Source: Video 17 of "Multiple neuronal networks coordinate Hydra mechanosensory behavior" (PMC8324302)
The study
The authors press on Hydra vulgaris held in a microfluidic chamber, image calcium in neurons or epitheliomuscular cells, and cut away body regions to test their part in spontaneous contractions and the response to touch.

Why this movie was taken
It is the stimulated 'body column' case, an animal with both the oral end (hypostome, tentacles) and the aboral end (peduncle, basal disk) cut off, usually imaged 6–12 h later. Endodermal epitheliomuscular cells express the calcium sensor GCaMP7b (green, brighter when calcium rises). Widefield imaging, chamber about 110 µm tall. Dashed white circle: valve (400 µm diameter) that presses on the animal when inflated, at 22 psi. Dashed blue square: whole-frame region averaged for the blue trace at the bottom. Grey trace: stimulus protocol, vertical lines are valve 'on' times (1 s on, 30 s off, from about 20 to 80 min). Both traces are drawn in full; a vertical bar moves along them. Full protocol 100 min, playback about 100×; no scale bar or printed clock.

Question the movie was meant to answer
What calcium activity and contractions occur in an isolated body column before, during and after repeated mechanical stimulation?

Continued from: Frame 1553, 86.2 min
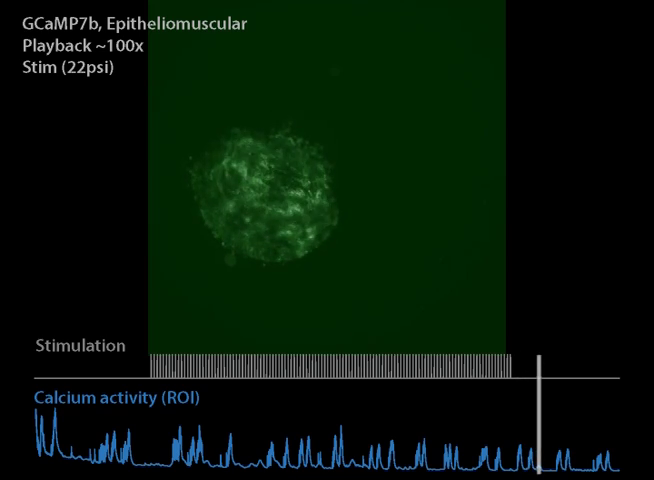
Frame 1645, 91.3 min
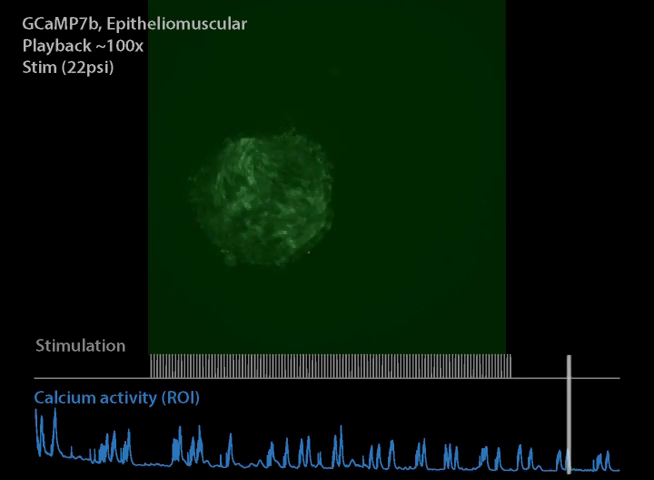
The isolated column goes through its quietest spell and then begins a new calcium rise, with no press for about 10 min. The glow left by the surge at 86.0 min shrinks to a few muscle-cell groups around the centre by 87.1 min and is gone by 87.9 min. Endodermal calcium then stays at the lowest level of the recording so far through 91.1 min, apart from a slight lift near 89.3 min. By 91.3 min cells brighten in curved, parallel streaks at the upper left and in patches along the lower and right flanks, with much of the centre still dim. Recruitment may be partial or just beginning.

The new rise comes about 5.3 min after the surge at 86.0 min. With no touch to time it, the delay probably comes from the tissue itself, for example recovery of remaining neurons or of coupled muscle.

The wall is fairly round while dim, then flattens at its upper and lower-right margins as calcium rises, consistent with weak contraction. The streaks may be aligned muscle cells or fold crests.

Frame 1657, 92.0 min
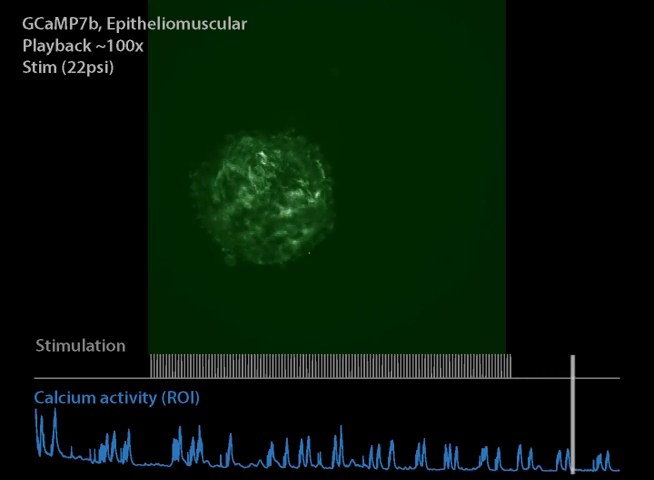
The isolated column's endoderm turns the weak rise at 91.3 min into a column-wide calcium event about 10 min after the last press. Calcium jumps within several seconds, so the earlier rise was the start of recruitment. At 91.4 min muscle cells are most active in the upper-left streaks, the left-hand bands and a belt across the right half. By 91.8 min the upper-left margin has faded while the left-hand bands and a right-central group remain intense. This could be one sustained event with uneven clearance or two pulses, because the moments between are unsampled. Calcium then falls, leaving scattered groups and a thin strip on the right margin at 92.0 min.

The left-hand bands again take part strongly, supporting a partly recurring pattern set by folds, expression or preferred recruitment. The lower-right lobe pushes out by about 60 micrometres with the event, lengthening the piece along that diagonal by about 10%, from 1.25 to 1.37 mm, and has begun to draw back at 92.0 min, so contraction is probably modest but real. The remaining tissue can therefore still start widespread activity without touch, though whether neurons or coupled muscle trigger it stays hidden.

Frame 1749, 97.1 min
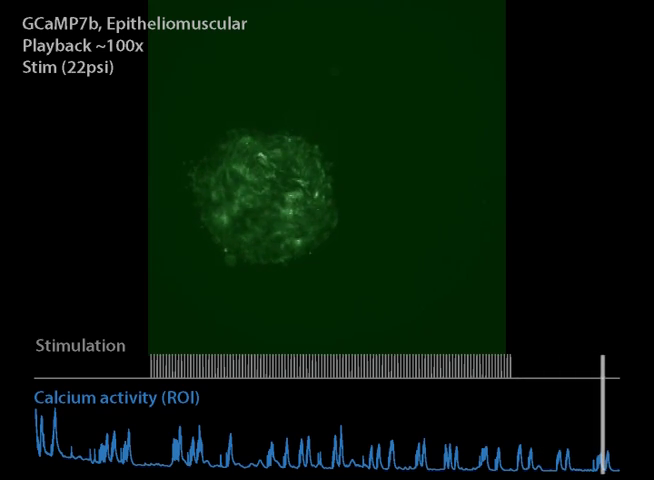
The isolated column completes one more quiet spell and builds up calcium slowly, about 15 min after the last press. Endodermal calcium is low across the piece by 92.8 min and stays low at 93.7 min, then lifts slightly by 94.6 min. By 95.4 min muscle cells along the upper-left flank are clearly active, with patches at the lower right. At 96.3 min activity is broad but moderate and strongest on the left and in the right-central group. This gradual build-up suggests local groups precede wider recruitment, but the frames cannot show that they trigger it.

By 97.1 min calcium has partly fallen, leaving patches right of centre and near the lower-left and lower margins. Unlike the abrupt event at 91.6 min, this rise takes about a minute and never reaches a full surge here, so broad activity can also be slow. The left-hand bands are now weak, while the right-central group recurs from 92.0 min, so the shared pattern is only partial.

The round wall becomes angular and flatter at its upper margin, consistent with contraction.

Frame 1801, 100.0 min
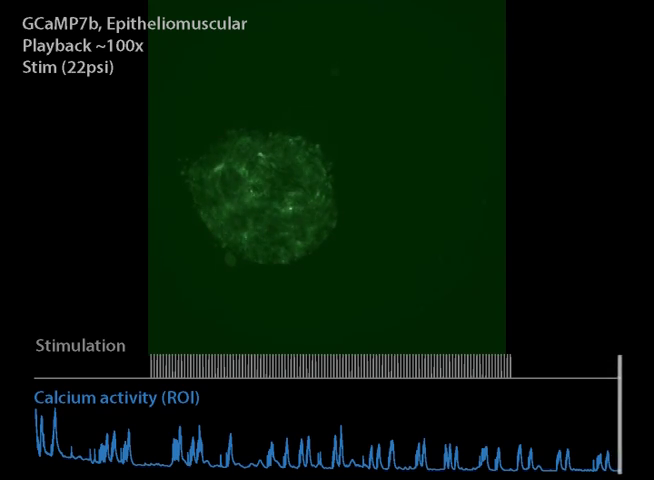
The isolated column's endoderm fires a last abrupt surge and then settles back to low calcium, about 16 min after the final press. The fall at 97.1 min was a lull: at 97.3 min calcium signal doubles across the piece, strongest at the upper left and along the right-central belt, and by 97.6 min it is already decaying. Most of this clears by 98.1 min, leaving a strip beside the re-emerging dark ring. A right-central group is still bright at 98.6 min, and by 100.0 min only scattered cells remain active.

As calcium falls, the wall pushes out a blunt corner on the left and holds it, probably through slow relaxation or displaced gut fluid.

Across the recording, this column fires column-wide surges before, during and after pressing, without clear one-to-one responses, and its surges become less frequent with time. Neither end is needed for activity, although sampling could miss weak evoked responses, and whether neurons or coupled muscle set the timing stays hidden.

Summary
The isolated column is a two-layered muscular tube. Remaining neurons, gap-junction-coupled muscle cells, or both could synchronize it, but GCaMP7b shows only endodermal muscle calcium. Within 13 s of the start, calcium rose across the tissue. Column-wide surges followed at 1.8, 8.2, 9.1, 10.2, 12.4, 14.9, 16.4 and 18.9 min, all before any press. During pressing (20.1 to about 81.3 min) surges came less often, at 23.1, 29.3, 34.7, 38.4, 41.3, 48.4, 49.8, 61.1, 62.9, 63.3, 70.4 and 71.1 min, with weaker broad rises between and a broad event near 81.1 min. After pressing, calcium rose broadly again near 83.3, 86.0, 91.6 and 97.3 min, and was low at 100.0 min. Small groups of muscle cells flared between these events. With most surges the piece lengthened along one diagonal while narrowing across it or turning angular, and then rounded again, often within half a minute but sometimes over minutes. This fits modest contraction, probably including circular endodermal fibres, though fibre shortening itself was not visible. The piece also spread slowly, by roughly a fifth in area, perhaps through osmotic inflation.

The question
The movie answers this partly. It is clear about spontaneous activity: column-wide surges and shape changes occur before pressing and after it, without either end. In the frames there are about nine surges in the first 20 min, about fifteen clear surges or broad rises in 61 min of pressing, and four in the last 19 min. About 119 presses therefore met roughly one broad event in every eight, and nearly ten minutes of pressing (71 to 80 min) passed without one, so no one-to-one response is evident and pressing did not visibly raise the rate. Weak, brief or occasional evoked responses remain possible, because frames about 13 s apart cannot time an event against a 1 s press, and this is one animal. The plotted trace does not follow the brightness of the tissue shown (no correlation at any plausible delay), although the same comparison works for the stimulated whole, headless and bisected animals in this study. Counts and timing here therefore rest on the frames. Contraction is judged only from outline.

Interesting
1. Surges slow from about 0.45 per minute before pressing to about 0.25 during it and 0.2 afterwards. The gaps already lengthen before the first press, and in the unpressed body-column movie the rises in the frames also thin out with time. This could mean recovery from loading or light, fatigue, or reorganization after amputation. I am fairly sure of the slowing, not of its cause; bleaching lowers the signal and could hide weak events. Unpressed columns recorded at several times after cutting, with and without neurons, would test it.

2. Small muscle-cell groups flare without spreading (30.4 to 33.3 and 35.7 to 37 min), while other local activity precedes surges (48.0, 70.0 and 91.3 min). In other work nerve-free Hydra lose spontaneous contraction bursts yet still contract when pinched, and heptanol, a gap-junction blocker, abolishes that pinch response (PMC3882753). Local flares may therefore be muscle activity, and column-wide surges the result of neural drive spread by coupling. Confidence is moderate, since folds can mimic brightness. Imaging neurons and muscle together, and blocking gap junctions, would test it.

3. Lengthening with narrowing, rather than simple shrinking, accompanies most surges, most cleanly before 30 min, and the same lower-right lobe usually pushes out. This suggests a fixed axis on which circular fibres squeeze fluid, or a weak spot such as a cut end. The lobe retracts quickly after some surges (70.5 min) but stays out for a minute or more after others (48.4 and 63.3 min). Confidence is moderate. Imaging both layers' calcium with a marked oral end, and comparing open with sealed columns, would separate these.

